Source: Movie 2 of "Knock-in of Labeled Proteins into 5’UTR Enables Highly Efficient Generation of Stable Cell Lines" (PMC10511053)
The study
The authors use CRISPR/Cas9 to insert tagged genes into the 5'UTR of the matching endogenous gene in cultured mouse cells, so that the tagged protein is driven by the gene's own promoter. They examine the resulting lines, including their use for live imaging.

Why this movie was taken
It tests live imaging of a drug response in a stable mIMCD-3 line (mouse inner medullary collecting duct cells) with EGFP-alpha-tubulin (Tuba1a) knocked in. Cells at about 50% confluency were filmed by confocal microscopy (60X oil objective), one frame per minute for 1 h. Taxol, a microtubule-stabilising drug, was added to 5 µM after 5 min of imaging, so about 5 min on the printed clock, which runs from 0 to 60 min; no label marks the addition. Single panel, one channel: EGFP-tubulin in blue-to-green pseudocolour, apparently green for stronger signal. No scale bar is visible in the frames supplied.

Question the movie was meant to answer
Does the distribution of EGFP-tubulin change after Taxol is added, and if so when and where in the cell?

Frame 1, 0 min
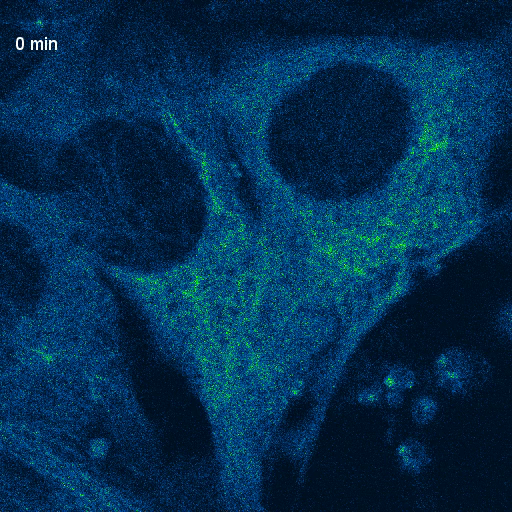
These collecting-duct epithelial cells keep their tubulin in two exchanging pools: free alpha/beta dimers in the cytosol and dimers assembled into microtubules, which grow and abruptly shrink as GTP bound to beta-tubulin is hydrolysed. EGFP-alpha-tubulin, expressed from the Tuba1a promoter, reports both pools together. Taxol, due at about 5 min, binds beta-tubulin within the polymer and slows its disassembly; at micromolar doses it is known from other work to drive free dimers into polymer and often into bundles. The test is whether tagged tubulin redistributes in the same way here.

Before the drug, much of the tubulin looks diffuse: a grainy haze fills the cytoplasm, while intact interphase nuclei exclude it and stand out as dark ovals. Part of that haze is probably a dense mesh of single microtubules too fine and noisy to resolve. Polymer is suggested by short strands along the flank of one nucleus and along the edges of the tapering cell extension, and by faint fibres crossing that same nucleus, probably running over or under it. The brighter patch beside the other large nucleus could be a microtubule-organising centre, though no clear radial array confirms it. No thick bundles are evident, so this is the baseline for judging Taxol.

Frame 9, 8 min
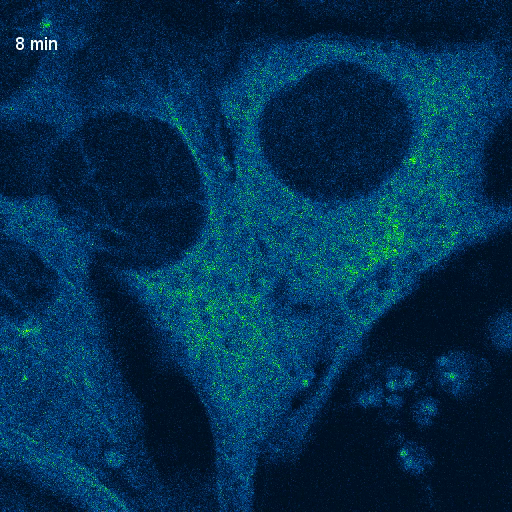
About 3 min after Taxol was due, the cells show no clear net transfer of tubulin from dimer to polymer. EGFP-tubulin still forms a grainy cytoplasmic haze, with no thick bundles, and the nuclei still exclude it. Taxol must enter the cells and bind along existing microtubules before added polymer becomes visible, so a lag is plausible.

The best candidate change is in a neighbouring cell at the field's upper edge, where a small EGFP-tubulin spot present from 0 min brightens, mostly after about 6 min. The left cell also has a small spot from the start, which drifts toward its nucleus without brightening clearly. Spots that exist before the drug could be centrosomes. Fibres crossing the left nucleus and the strand on its flank also look a little sharper at 8 min, but similar fibres were there before the drug, and a small focus shift would sharpen them.

The bright patch beside the other large nucleus had faded by 4 min while tubulin brightened below that nucleus, so my suggestion of an organising centre there is weaker. That shift, and the widening gap between the left and central cells, began before Taxol, so they reflect ordinary remodelling, cell movement or focus.

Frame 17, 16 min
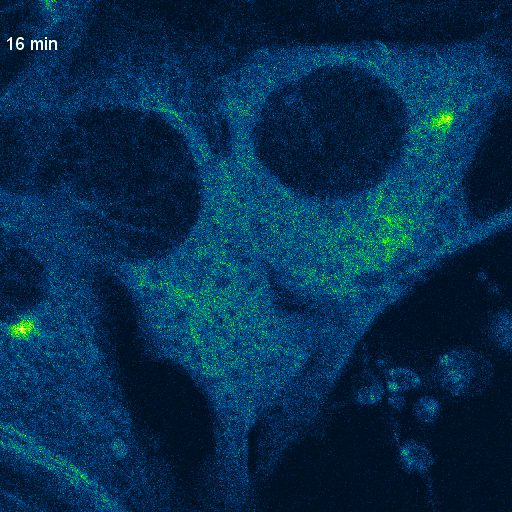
The cells are now gathering tubulin at discrete sites, the first clear redistribution since Taxol was due. In three separate cells a small spot becomes a compact, much brighter EGFP-tubulin focus. The one at the field's upper edge brightens to about 10 min, then drifts out of view; those beside the left cell's nucleus and the large right nucleus brighten mostly between about 9 and 16 min. The right one also moves away from the nuclear edge as it grows.

Taxol lowers the dimer concentration needed for assembly, so these foci are probably sites where new polymer forms and persists. Two of them grew from spots already present before the drug, which favours centrosomes, though no centrosome marker confirms that. A focus shift could bring such structures into view, but steady brightening in three cells makes it a weaker sole explanation. With the visible nuclei intact, centrosome maturation before mitosis remains possible, but is less likely in all at once.

Most cytoplasm remains hazy, so any dimer depletion is still modest. The fibres across the left nucleus, an earlier candidate for stabilisation, are no more distinct, so that reading is weaker. The central cell's tapering extension is narrower and dimmer than at 8 min.

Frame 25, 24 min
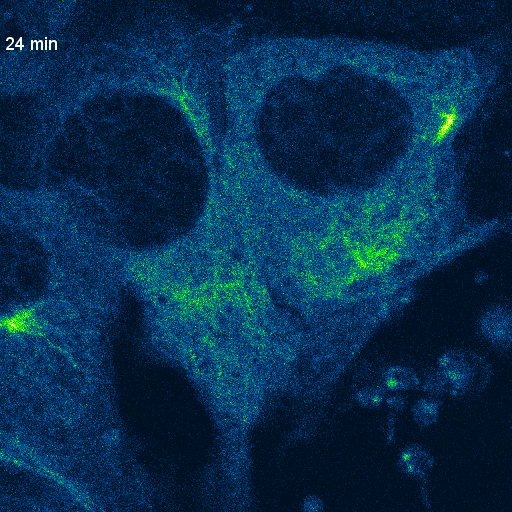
The cells now appear to be assembling tubulin into elongated polymer, both at the two foci and in the cytoplasm. By 19 min the right cell's focus has stretched from a spot into a short bar, which persists and brightens to 24 min. The left focus becomes angular and sends out fine fibres, one reaching well into the cytoplasm by 24 min. Bundling of Taxol-stabilised microtubules would explain both. Taxol crystals coated with tubulin can mimic such asters and bundles in vitro (PMC2194920), so they remain an untested alternative. The bar's shape weakens my centrosome suggestion for the right focus, while the left could still be an organising centre.

From about 21 min, EGFP-tubulin below the right nucleus gathers from haze into coarse, branching strands, and the strand flanking the left nucleus strengthens. Much haze remains, so conversion is partial.

The cells also draw in their edges. The right cell's margin retreats toward the bar by about a sixth of the nuclear width, so the bar ends up close to the edge, and that cell's side arm and the central cell's tapering extension thin. Retraction could follow from lost dynamic microtubules or raised contractility, but the margin was already creeping inward earlier. The right nucleus gains a notch in its upper edge, clearest at 24 min, with no bundle visible there.

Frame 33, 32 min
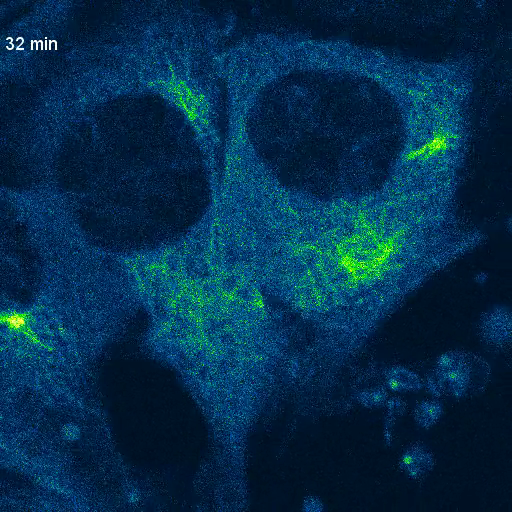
The cells keep converting tubulin into coarser polymer around the nuclei. Below the right nucleus, the branching strands thicken into a dense tangle by 29 to 32 min, and finer fibres emerge in the haze below the left nucleus. The single strand flanking the left nucleus broadens into a splayed group of fibres. This fits Taxol-stabilised microtubules lengthening and associating laterally, probably without all being anchored at a centrosome. Considerable haze remains, so assembly still looks incomplete.

The right cell's bar behaves as one stiff unit: it tilts slowly until 29 min, then swings by about 25 degrees within two minutes to point at the nucleus, while its outline frays into fibres. The cell corner above the bar and the side arm below it draw in, but the hollow margin right beside the bar bulges back out during the swing, so the edge straightens. Cortical tension or motors could be turning the bar, though neither is labelled.

The left focus keeps a bright core while its fibres change: several reach out at 25 to 27 min, one long straight fibre at 28 min, and only short ones by 32 min. They may be moving out of plane rather than shortening. The right nucleus's notch smooths out by about 27 min, so it was not a lasting indentation by bundles.

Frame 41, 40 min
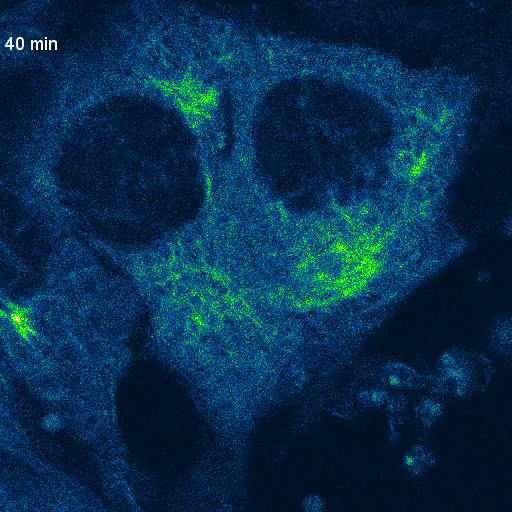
The cells now rearrange the polymer they have built as well as adding to it. Below the right nucleus, the tangle spreads and by 39 to 40 min lies partly in a curved band facing the cell's lower margin. Long, Taxol-stabilised microtubules confined by the cell edge would probably bend and align this way. Strands also reach the nucleus's lower border, which becomes ragged from about 34 min; they may be pressing on it or crossing over it, and a focus shift could contribute.

The right cell's bar thins by 35 min, then breaks up into a loose group of short fibres around a smaller bright patch, so it was probably a loosely held bundle rather than the stiff unit I described. The left focus sends out a new long fibre at 33 min, which gives way to a shorter, thicker arm by 34 to 36 min, then a wedge, then splayed fibres by 40 min, suggesting fibres gathering together or tilting out of plane.

The group flanking the left nucleus broadens, with finer fibres above it. At the periphery, the right cell's side arm has shrunk to a pointed corner and the central cell's tapering extension fades almost to background by about 36 min, so the polymer-rich centre and the retreating edges change over the same period. Haze persists, so conversion remains incomplete.

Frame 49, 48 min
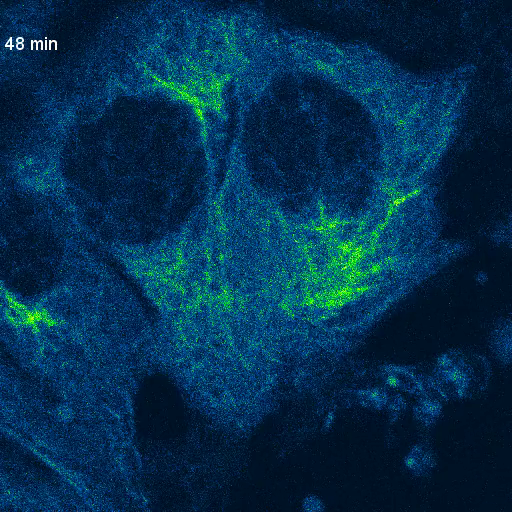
The cells are now linking their stabilised polymer into longer, thinner bundles. In the right cell, the loose fibres regather from about 43 min, and by 45 min form a kinked bundle joining the tangle below the nucleus. The fibres above and beside the left nucleus similarly tighten into a strand that bends around its edge and, by 48 min, runs down between the two nuclei. Taxol-stabilised microtubules could slide together, pulled by motors or held by crosslinkers, with some end growth; neither motors nor crosslinkers are labelled. The bar's breakup was therefore not lasting, and the tangle's curved band has also loosened into strands reaching toward the nucleus, weakening my idea that the cell edge sets its shape.

The left focus loosens instead: it dims and splays at 44 min, recovers a bright core at 45 to 46 min, and is diffuse again at 48 min, so its polymer is not held as one fixed body, or it drifts in and out of the plane. The cell-free gap nearby, which widened until about 29 min, closes to less than half its 41-min area, so the left cell is probably advancing into it, although a shift toward the substrate could contribute. Haze persists, so conversion remains partial.

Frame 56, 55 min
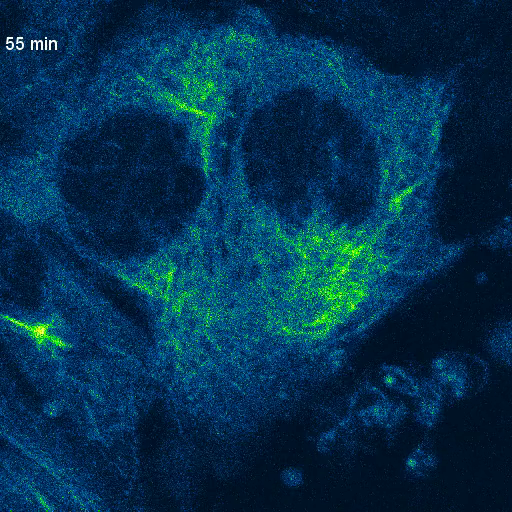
The cells are consolidating polymer locally more than joining it into a longer network. In the left cell, the focus tightens around a bright core by about 50 min, then from 52 to 53 min carries a straight, intense bundle on one side and a shorter arm on the other. Taxol-stabilised microtubules are probably packing side by side around a shared centre. This strengthens the organising-centre reading, although bundles crossing at one point would look similar.

In the right cell, the kinked bundle is reduced mainly to a short bar by 52 min; its link to the tangle thins and then comes and goes as a faint strand, so it is weakened rather than cleanly cut. The strand between the two nuclei shortens. My idea that bundles were linking up therefore described a partly passing arrangement. The tangle spreads against the nucleus's ragged lower border and again curves along its outer side, so confinement by the cell edge regains some support.

Below the left nucleus, strands sharpen along the cell margin, and a small compact spot brightens there at about 52 to 54 min, too briefly to call an organising centre. The cell-free gap nearly closes, consistent with continued spreading. Haze persists, so assembly remains partial.

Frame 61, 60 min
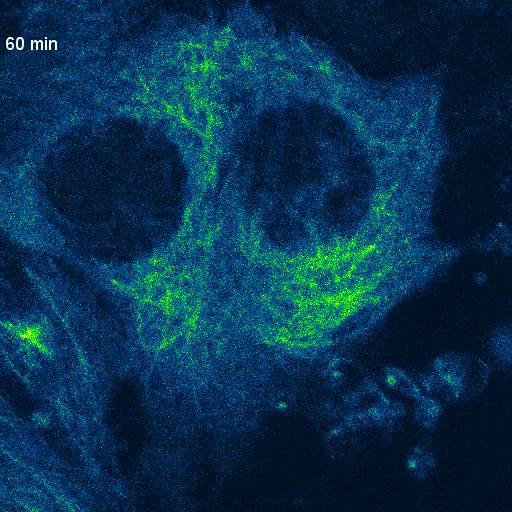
The cells end the hour with stabilised polymer concentrated around their nuclei, still being rearranged. Below the right nucleus, the tangle spreads into roughly aligned, curving strands, consistent with packing between nucleus and cell edge. Tubulin signal also divides that nucleus's lower part into dark lobes by 60 min; bundles may be indenting it or crossing over it.

Individual bundles remain short-lived: the right cell's bar turns and shortens by 58 min, then gives way to small fibres, while the straight strand above the left nucleus loosens into a mesh. The left focus loses much of its straight bundle by 60 min, leaving a wedge, so lasting bundle packing there is less certain. A long fibre sharpens along that cell's margin from 58 min, through growth, bundling or focus.

A cell-free gap reopens nearby, so my continued-spreading reading was too simple. Overall, EGFP-tubulin redistributed from about 8 min onward, first into foci in three cells, then into perinuclear bundles, while the right cell's side arm and the central cell's extension withdrew from the plane; persistent haze indicates incomplete assembly. Without an untreated control here, Taxol remains the likely, not proven, cause.

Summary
Collecting-duct cells exchange tubulin between free dimers and dynamic microtubules. Taxol binds beta-tubulin in the polymer and slows disassembly, which in other work shifts dimers into stable, often bundled microtubules. Before the drug (0 min), EGFP-tubulin is mostly haze, probably dimers plus unresolved microtubules, with a few strands and small spots. At 8 min, about 3 min after Taxol was due, there is no clear net shift, though one spot at the field's edge is brightening. By 16 min three cells have formed bright compact foci, one of which has drifted out of view. From about 19 to 32 min, the right cell's focus becomes a bar, the left focus sends out changing fibres, and haze below the right nucleus gathers into a tangle. Over the same period the right cell's side arm and the central cell's extension thin and withdraw. From then to 60 min the cells rearrange this polymer as well as add to it: bundles form, turn and loosen, while the perinuclear tangle persists and spreads into curved, roughly aligned strands. Haze remains, so assembly is incomplete. The large nuclei stay distinct, with no visible mitosis.

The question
Yes, the distribution changes, but the movie only partly answers the question because the cause is untested. The first clear change is the brightening of foci in three cells at about 8 to 17 min, roughly 3 to 12 min after Taxol was due (compare 0 and 16 min). Coarse strands follow from about 21 min, mainly below the right nucleus and beside the left one (32 min). By 48 and 60 min they are prominent around both large nuclei, while outer cytoplasm stays hazier. Mean displayed signal over the field changes by less than a tenth, which fits redistribution better than new tubulin. Timing and bundled form fit Taxol. Five minutes of baseline, no vehicle control and possible focus drift leave attribution likely, not proven; dimer-to-polymer conversion is inferred, not measured.

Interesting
1. The foci diverge. The left one grows from a spot present before the drug and lasts to 60 min, though it loosens at times; the right one becomes a bar, breaks up by about 40 min, regathers by 45 min and disperses again. The left may be a centrosome and the right a free bundle. Tubulin-coated Taxol crystals, which mimic asters and bundles in vitro at micromolar doses (PMC2194920), are an alternative, but the pre-drug spot and the bar's fraying and regathering make them less likely. Confidence is low to moderate. A pericentrin or gamma-tubulin marker, with transmitted light to look for crystals, would distinguish these.

2. The right nucleus gains a ragged lower border from about 34 min, and by 60 min tubulin signal separates dark lobes there. In human fibroblasts, 5 nM paclitaxel gathers microtubule bundles around interphase nuclei and deforms them without division (PMC12863304), so stabilised bundles might do the same here. Confidence is low, since fibres crossing above or below would look similar. Z-stacks with lamin and DNA markers, with and without Taxol, would test this.

3. The central cell's tapering extension narrows between about 8 and 32 min and fades almost to background by about 36 min, while the right cell's side arm shrinks to a corner between about 18 and 36 min, as bundles collect around the nuclei. Loss of dynamic microtubules at the periphery could weaken support for these processes or alter contractility. Some narrowing began before Taxol, and lifting out of plane would look similar. Confidence in the shape change is moderate, in its cause low. Membrane and EB1 markers, vehicle controls and myosin inhibition would help.

